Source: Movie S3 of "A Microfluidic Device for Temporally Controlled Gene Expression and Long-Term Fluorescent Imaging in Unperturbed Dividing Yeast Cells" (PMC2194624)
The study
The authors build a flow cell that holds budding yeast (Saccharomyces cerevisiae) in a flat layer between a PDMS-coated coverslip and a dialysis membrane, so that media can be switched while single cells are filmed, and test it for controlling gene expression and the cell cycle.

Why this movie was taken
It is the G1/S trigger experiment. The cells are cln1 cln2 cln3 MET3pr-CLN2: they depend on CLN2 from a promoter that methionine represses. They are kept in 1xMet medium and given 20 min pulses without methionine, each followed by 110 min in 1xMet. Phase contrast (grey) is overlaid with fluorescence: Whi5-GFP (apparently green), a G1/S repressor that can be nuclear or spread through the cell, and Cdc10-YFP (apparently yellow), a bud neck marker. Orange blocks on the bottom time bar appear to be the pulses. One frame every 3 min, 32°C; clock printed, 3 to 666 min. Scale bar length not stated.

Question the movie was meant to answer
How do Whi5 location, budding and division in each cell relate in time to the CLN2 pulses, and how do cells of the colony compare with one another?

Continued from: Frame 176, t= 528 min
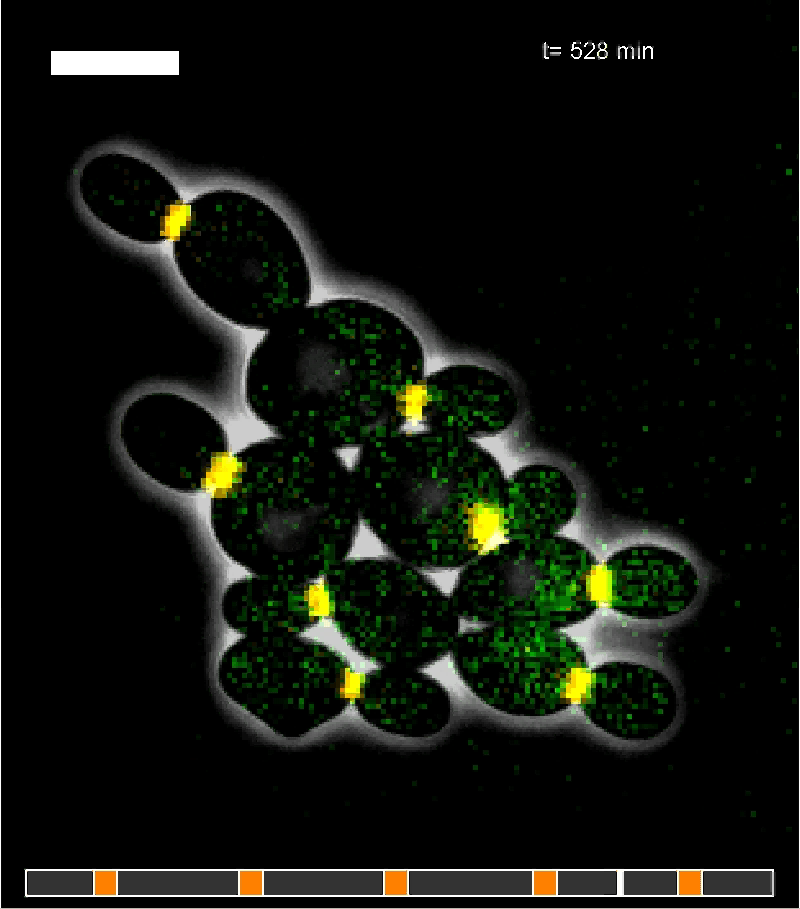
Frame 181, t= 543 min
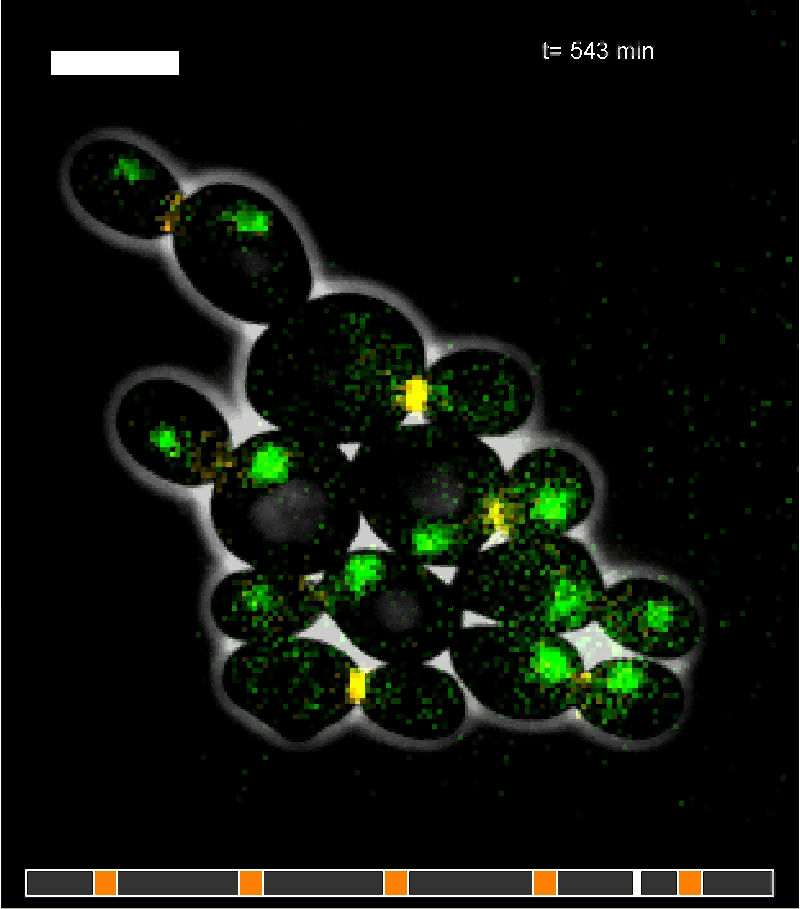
Six of the eight pairs leave mitosis within about 10 min, about an hour after methionine returned, so this colony-wide exit again runs without supplied Cln2. Falling Cdk1 activity probably lets Whi5 be dephosphorylated and re-imported. One small cell farthest from the oval daughter leads with its bud at 531 min; others follow from 534 min, and the oval daughter and central vacuolated cell, each with its bud, join by 540 min. In these last two, Cdc10 is still strong at 540 min but falls sharply by 543 min, so Whi5 return again precedes septin disassembly by minutes.

The large vacuolated cell and the angular cell, with their buds, keep Whi5 dispersed and Cdc10 strong at 543 min. The former budded last, so its lateness probably began near Start. The angular cell, however, was the first to lose nuclear Whi5 in this cycle and among the first to mark its bud site, so its delay arose later, within the budded phase. Some buds re-import Whi5 while still small, suggesting that exit does not wait for a fixed bud size.

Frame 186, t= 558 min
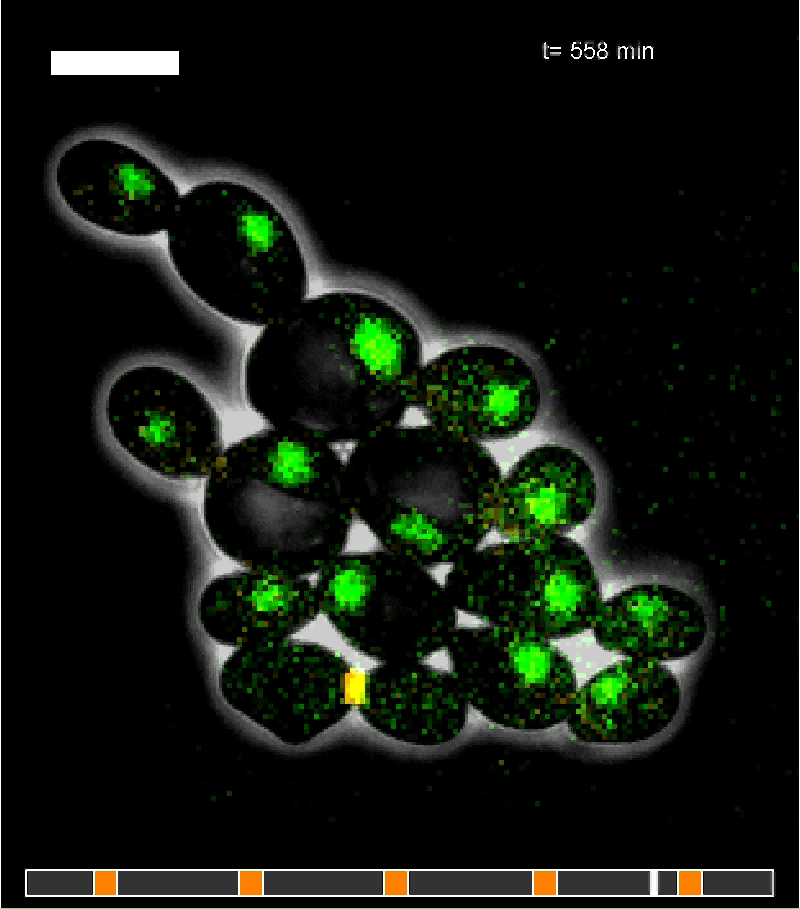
The colony is almost back in G1, with one straggler. The large vacuolated cell and her bud now leave mitosis: Whi5 starts to gather in both at 549 min while Cdc10 is still strong, is compact in both nuclei by 552 min as the septin band shrinks, and the band is all but gone by 555 min. Once exit begins, re-import and septin loss take only about 6 min, the same quick order as in earlier divisions, so cells differ mainly in when exit is triggered.

The angular cell and her bud still keep Whi5 dispersed and a firm Cdc10 band at 558 min. She marked her bud site before the vacuolated cell did, yet has now been overtaken, so her delay lies within the budded phase, perhaps in slow bud growth, DNA replication or mitosis under crowding.

The other six pairs hold nuclear Whi5 without new buds, as expected in methionine. The next pulse, near 580 min, could meet the angular cell still budded.

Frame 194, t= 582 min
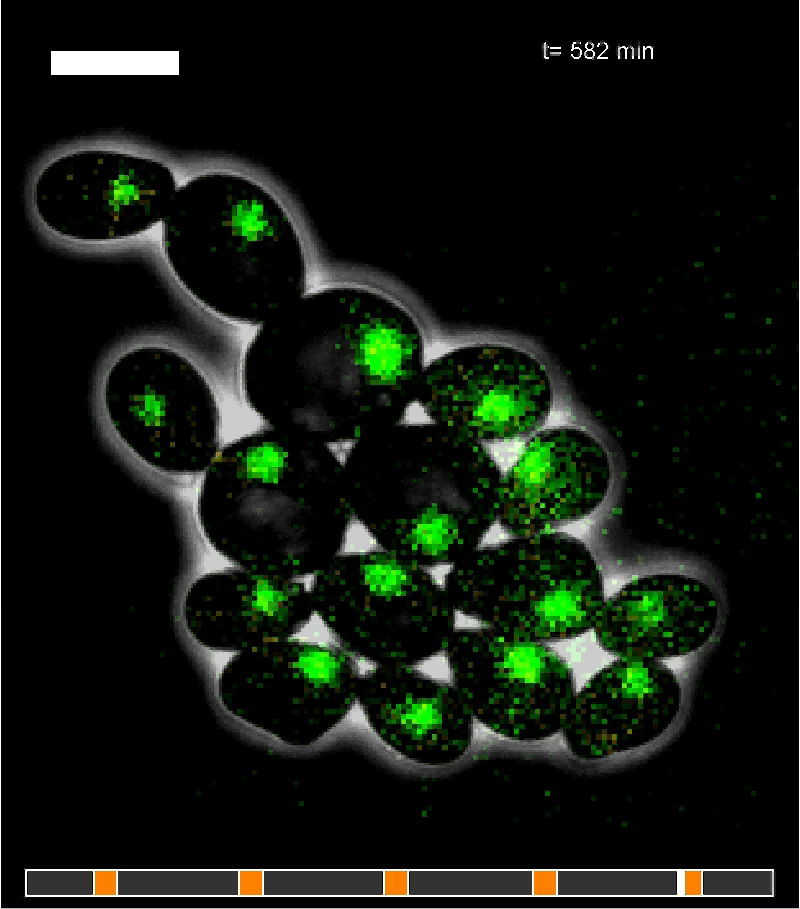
The colony finishes its fourth-pulse cycle just as the fifth pulse begins, leaving sixteen cells in G1. The angular cell and her bud are last out of mitosis: Whi5 is still dispersed in both at 561 min but compact in both nuclei by 567 min, as Cdc10 at their neck shrinks; only traces of the septin band remain by 573 min. Once triggered, her exit is nearly as quick as the others', so her delay of about 15 min behind the vacuolated cell arose before Cdk1 activity fell. She therefore does not meet the pulse still budded, as I had thought possible.

The other cells hold nuclear Whi5 and form no buds, although several newest daughters visibly enlarge, again showing growth without Start. The outermost daughter also pivots at her junction, probably as her septum loosens.

No Whi5 export is visible by 582 min, as expected from the earlier lags. The pulse now tests cells roughly 15 to 50 min into G1.

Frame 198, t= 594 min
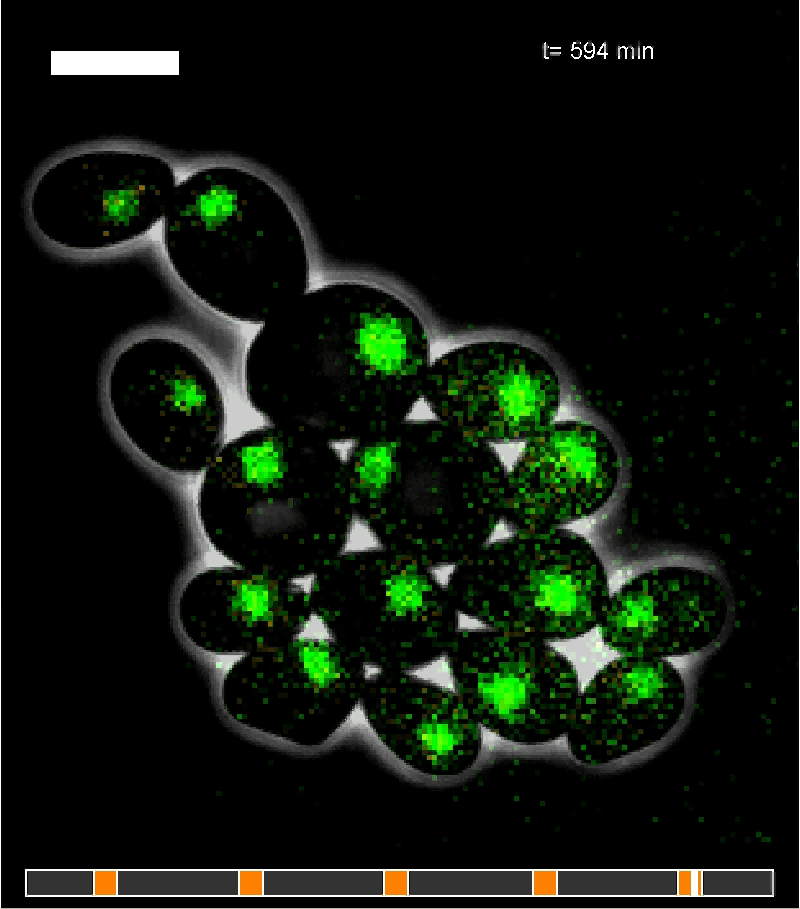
All sixteen cells are still held before Start, even though the fifth pulse has now run for roughly 12 min. Whi5 stays concentrated in every nucleus and no cell shows a Cdc10 patch or bud. This agrees with earlier pulses, in which export took about 20 min or more. Methionine probably has to leave the cell and the MET3 promoter switch on before enough Cln2 accumulates. The weaker Whi5 spot in the detached daughter at 591 min has recovered by 594 min, so it is not export.

Growth continues meanwhile: several small daughters enlarge, most clearly the one at the colony's far edge.

Nuclei also move within cells that are staying put. In the central vacuolated cell, the nucleus passes from one side of the vacuole to nearly the opposite side between 591 and 594 min. Microtubules reaching the cortex may pull it, or the vacuole may shift and push it; with no septin patch yet, movement toward a future bud site is only a guess.

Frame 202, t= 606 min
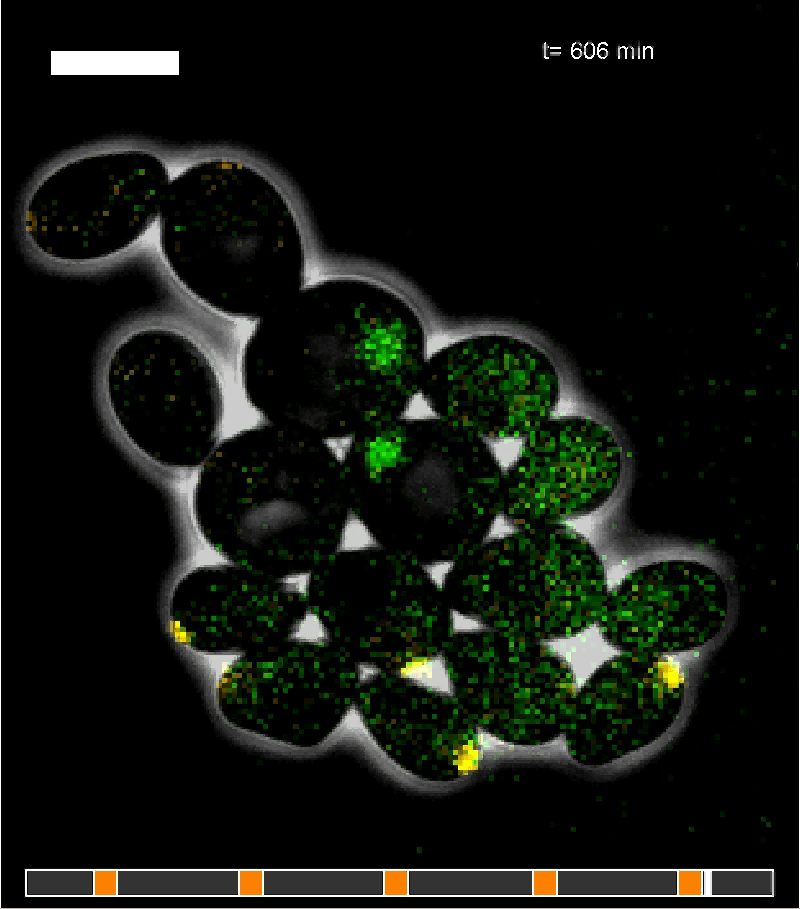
The fifth pulse is now releasing the colony through Start, with Whi5 export spreading through it over about 10 min. By 597 min several smaller cells away from the oval daughter are losing nuclear Whi5, about 15 min into the pulse and slightly sooner than I had expected. By 606 min, just after methionine returns, fourteen of sixteen cells have dispersed it. Cdc10 follows within minutes: the bottommost cell and the one at the colony's far lower edge, among the first to export, have septin patches by 603 min. By 606 min two more cells have clear patches and a few have faint ones; no bud is yet obvious.

Two large vacuolated cells retain weakening nuclear Whi5. One is the founder, which was also last to mark a bud site after the fourth pulse. She led after the second pulse and was among the first after the third, so her lateness is not a fixed trait; it has appeared as she grew larger and budded repeatedly. The central cell's Whi5 was never the brightest, so repressor amount alone explains lateness poorly. Cln2 diluted in a larger cell, or a later step changed by size or age, is possible.

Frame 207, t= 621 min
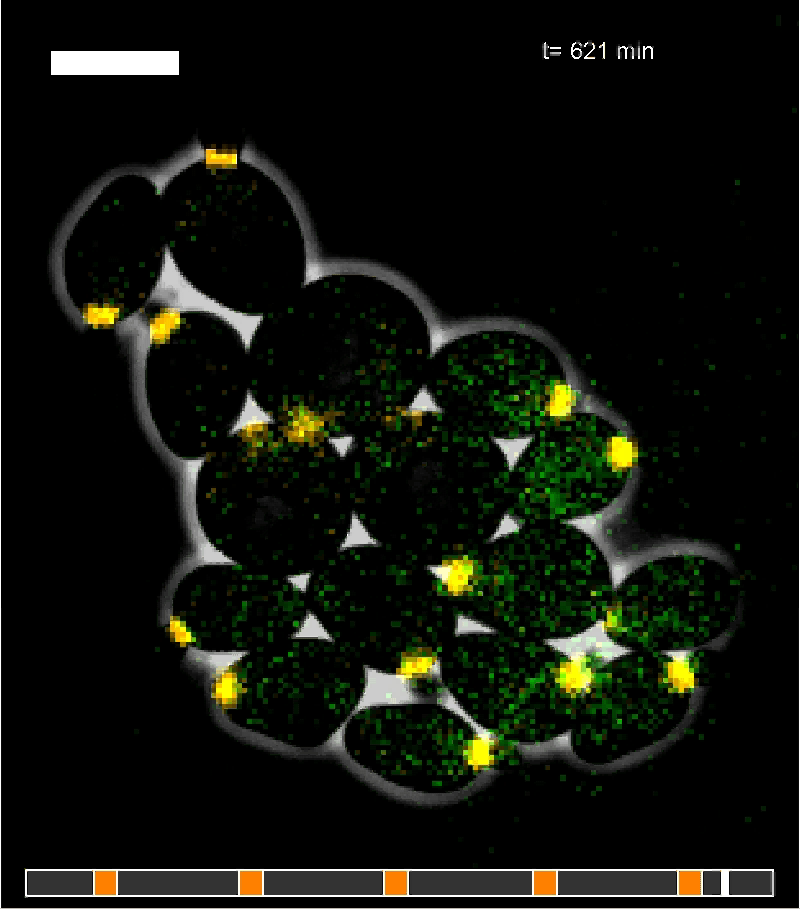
The last two large vacuolated cells now export Whi5, so the fifth pulse has released all sixteen cells. The one beside the oval daughter disperses it by 609 min and the central one by 612 min, about 30 min after the pulse began and shortly after methionine returned. Cln2 and mRNA already made probably sufficed. The usual SBF positive feedback through CLN1 and CLN2 cannot have helped, because this strain lacks those genes; other work links that loop to making Start irreversible (PMC2797597), so here each cell depends on the Cln2 from the pulse.

Most cells now assemble Cdc10 into strong bud-site bands, including the outer daughters by 609-612 min. Fainter, broader patches build up later where the large vacuolated cells touch, although their owners are hard to assign. The small rightmost cell shows only a faint patch at 621 min despite exporting Whi5 by 606, so large size alone cannot explain late septin assembly.

Buds begin to emerge, clearest on the oval daughter and beneath a lower central cell. The bottommost cell shifts away between 612 and 615 min, perhaps pushed by that bud or freed by septum loosening. The outermost daughter also pivots by 612 min.

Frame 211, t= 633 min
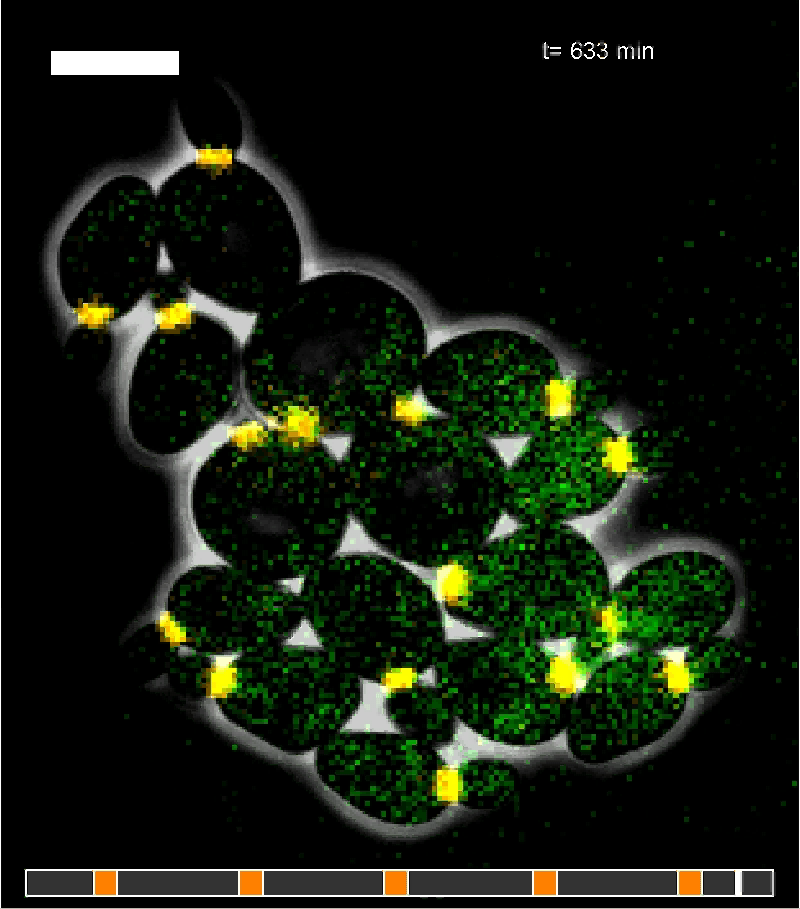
The whole colony is now in the budded part of the cycle, about half an hour after methionine returned. Sixteen Cdc10 sites are visible, matching the sixteen cells, although ownership stays uncertain where the large vacuolated cells meet. Their late, diffuse patches condense by 630-633 min, probably as septins gather into rings, with no clear buds beside them yet. The small rightmost cell's patch strengthens about threefold since 621 min and now matches the weaker sites elsewhere, so she has nearly caught up in septin assembly.

The leaders have moved on to bud growth. The oval daughter's bud expands quickly, and buds are now clear on the outer daughters and the bottommost cell. Whi5 stays dispersed, so no cell shows mitotic exit. Its signal roughly doubles across the colony between 621 and 627 min, too fast and too uniform for new synthesis, so focus or exposure probably explains it.

The lower central cell's bud fills its gap as the bottommost cell is displaced, supporting my pushing explanation. One outer daughter also tilts between 627 and 630 min, probably levered by her own wedged bud.

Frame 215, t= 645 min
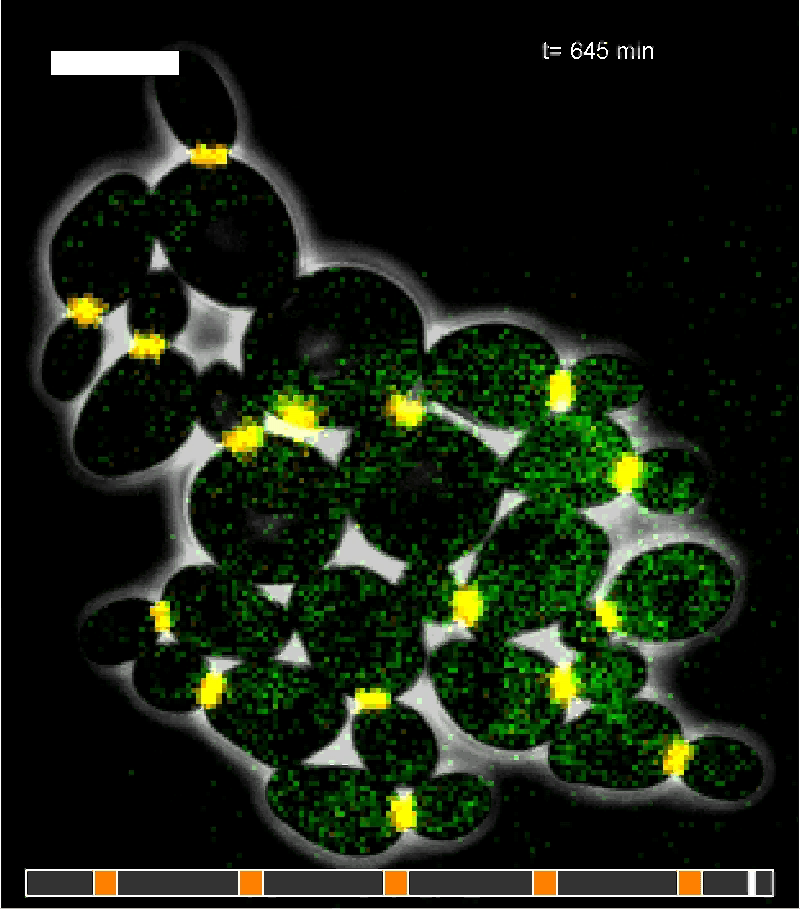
The colony is spending this stretch of the cycle on bud growth, and that growth is now strong enough to rearrange it. Cdc10 holds all sixteen necks and Whi5 stays dispersed in every cell, so none has left mitosis. The fourth-pulse exits began about 80 min after pulse onset; at that pace, the first would come near 660 min.

The late cells are catching up. A small bud emerges beside the lower left of the large vacuolated cells by 642 min, probably hers; buds at the other two late sites remain unclear. The small rightmost cell's septin patch condenses into a compact band, as expected for a maturing ring.

Between 639 and 642 min, the small cell at the lower right slides outward with her bud as a neighbour's bud expands into the space behind her. An outer daughter and the bottommost cell are also displaced beside growing buds. Turgor-driven expansion probably supplies the force, with loosened septa letting older cells yield.

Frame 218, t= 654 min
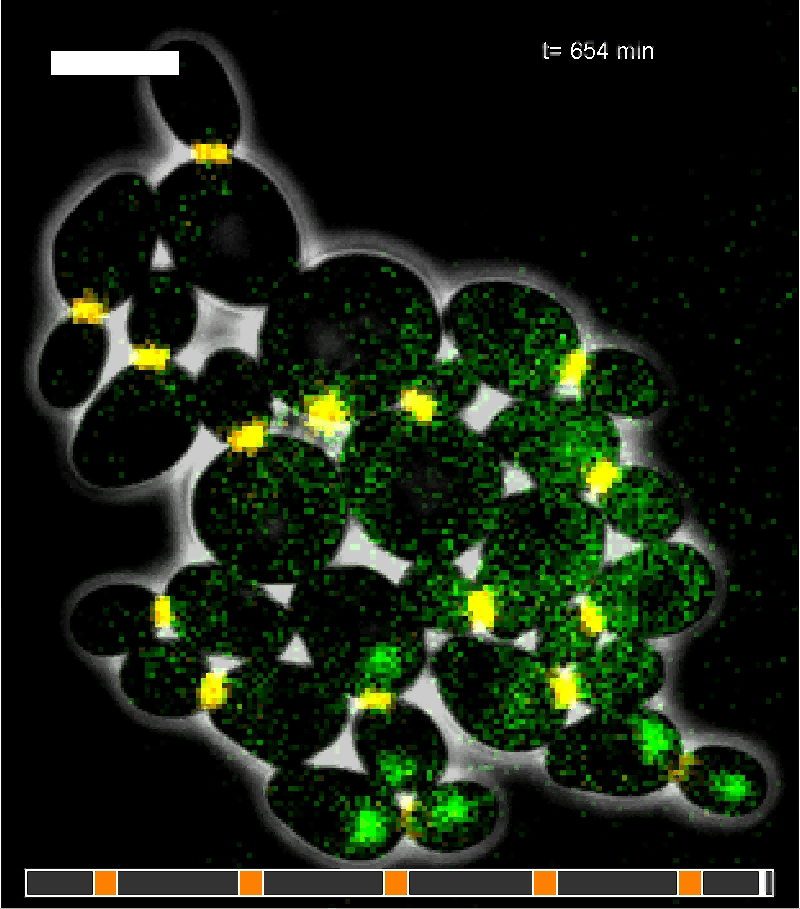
The first cells are now leaving mitosis in the fifth-pulse cycle, about 70 min after the pulse began and somewhat sooner than I predicted. Whi5 is dispersed everywhere at 648 min, but by 651 min it is compact in the bottommost cell, the lower-right cell and both their buds. Their neck Cdc10 then falls to traces by 654 min, so re-import again precedes ring disassembly by only minutes. The lower central cell and her bud follow by 654 min, with Whi5 gathering in both while Cdc10 remains strong. The first two pairs appear to be those with septin patches earliest, so here early Start does carry through to early exit, unlike in some previous cycles.

The other thirteen pairs remain budded without clear nuclear Whi5. Among the late vacuolated cells, the lower-left bud enlarges and a second bud appears at the right-hand site. Its growth probably helps push the upper-right pair outward between 645 and 648 min, as the oval cell on the right swings inward.

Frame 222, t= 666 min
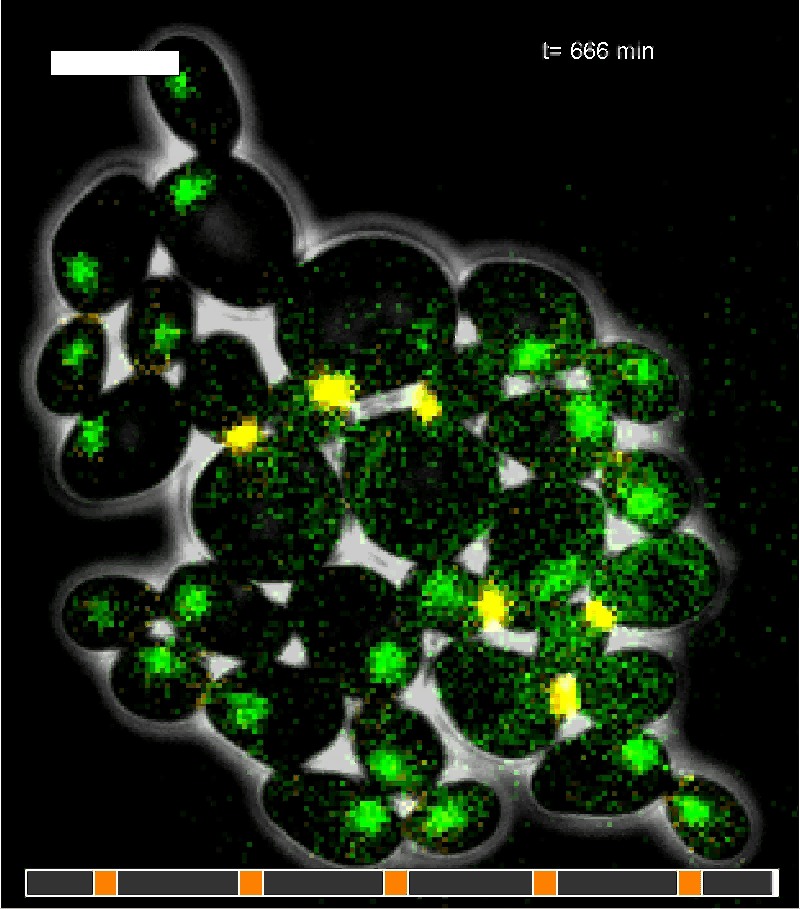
The colony is completing its fifth-pulse cycle in a wave of mitotic exit, about an hour after methionine returned. The oval daughter and her bud lead this wave, regaining nuclear Whi5 between 657 and 660 min. The outer pairs on the left and lower left follow by 660-663 min, and the two upper-right pairs by about 663 min. Ten of sixteen pairs have now lost their neck Cdc10 or kept only traces. An eleventh, in the right-centre, is just gathering Whi5 at 666 min with Cdc10 still strong, repeating the usual order.

Five pairs still hold Cdc10 with Whi5 dispersed: those at the three late vacuolated sites, the small rightmost cell's and one lower-right pair. Four of these marked bud sites late, so delay near Start largely carries through this time. Their growing buds probably pry the large vacuolated cells apart, opening a gap by 663 min.

Across the movie, each pulse from the second onward triggers one Start per waiting cell, while exit runs without supplied Cln2. Synchrony is strong but incomplete: cells still differ by minutes to tens of minutes.

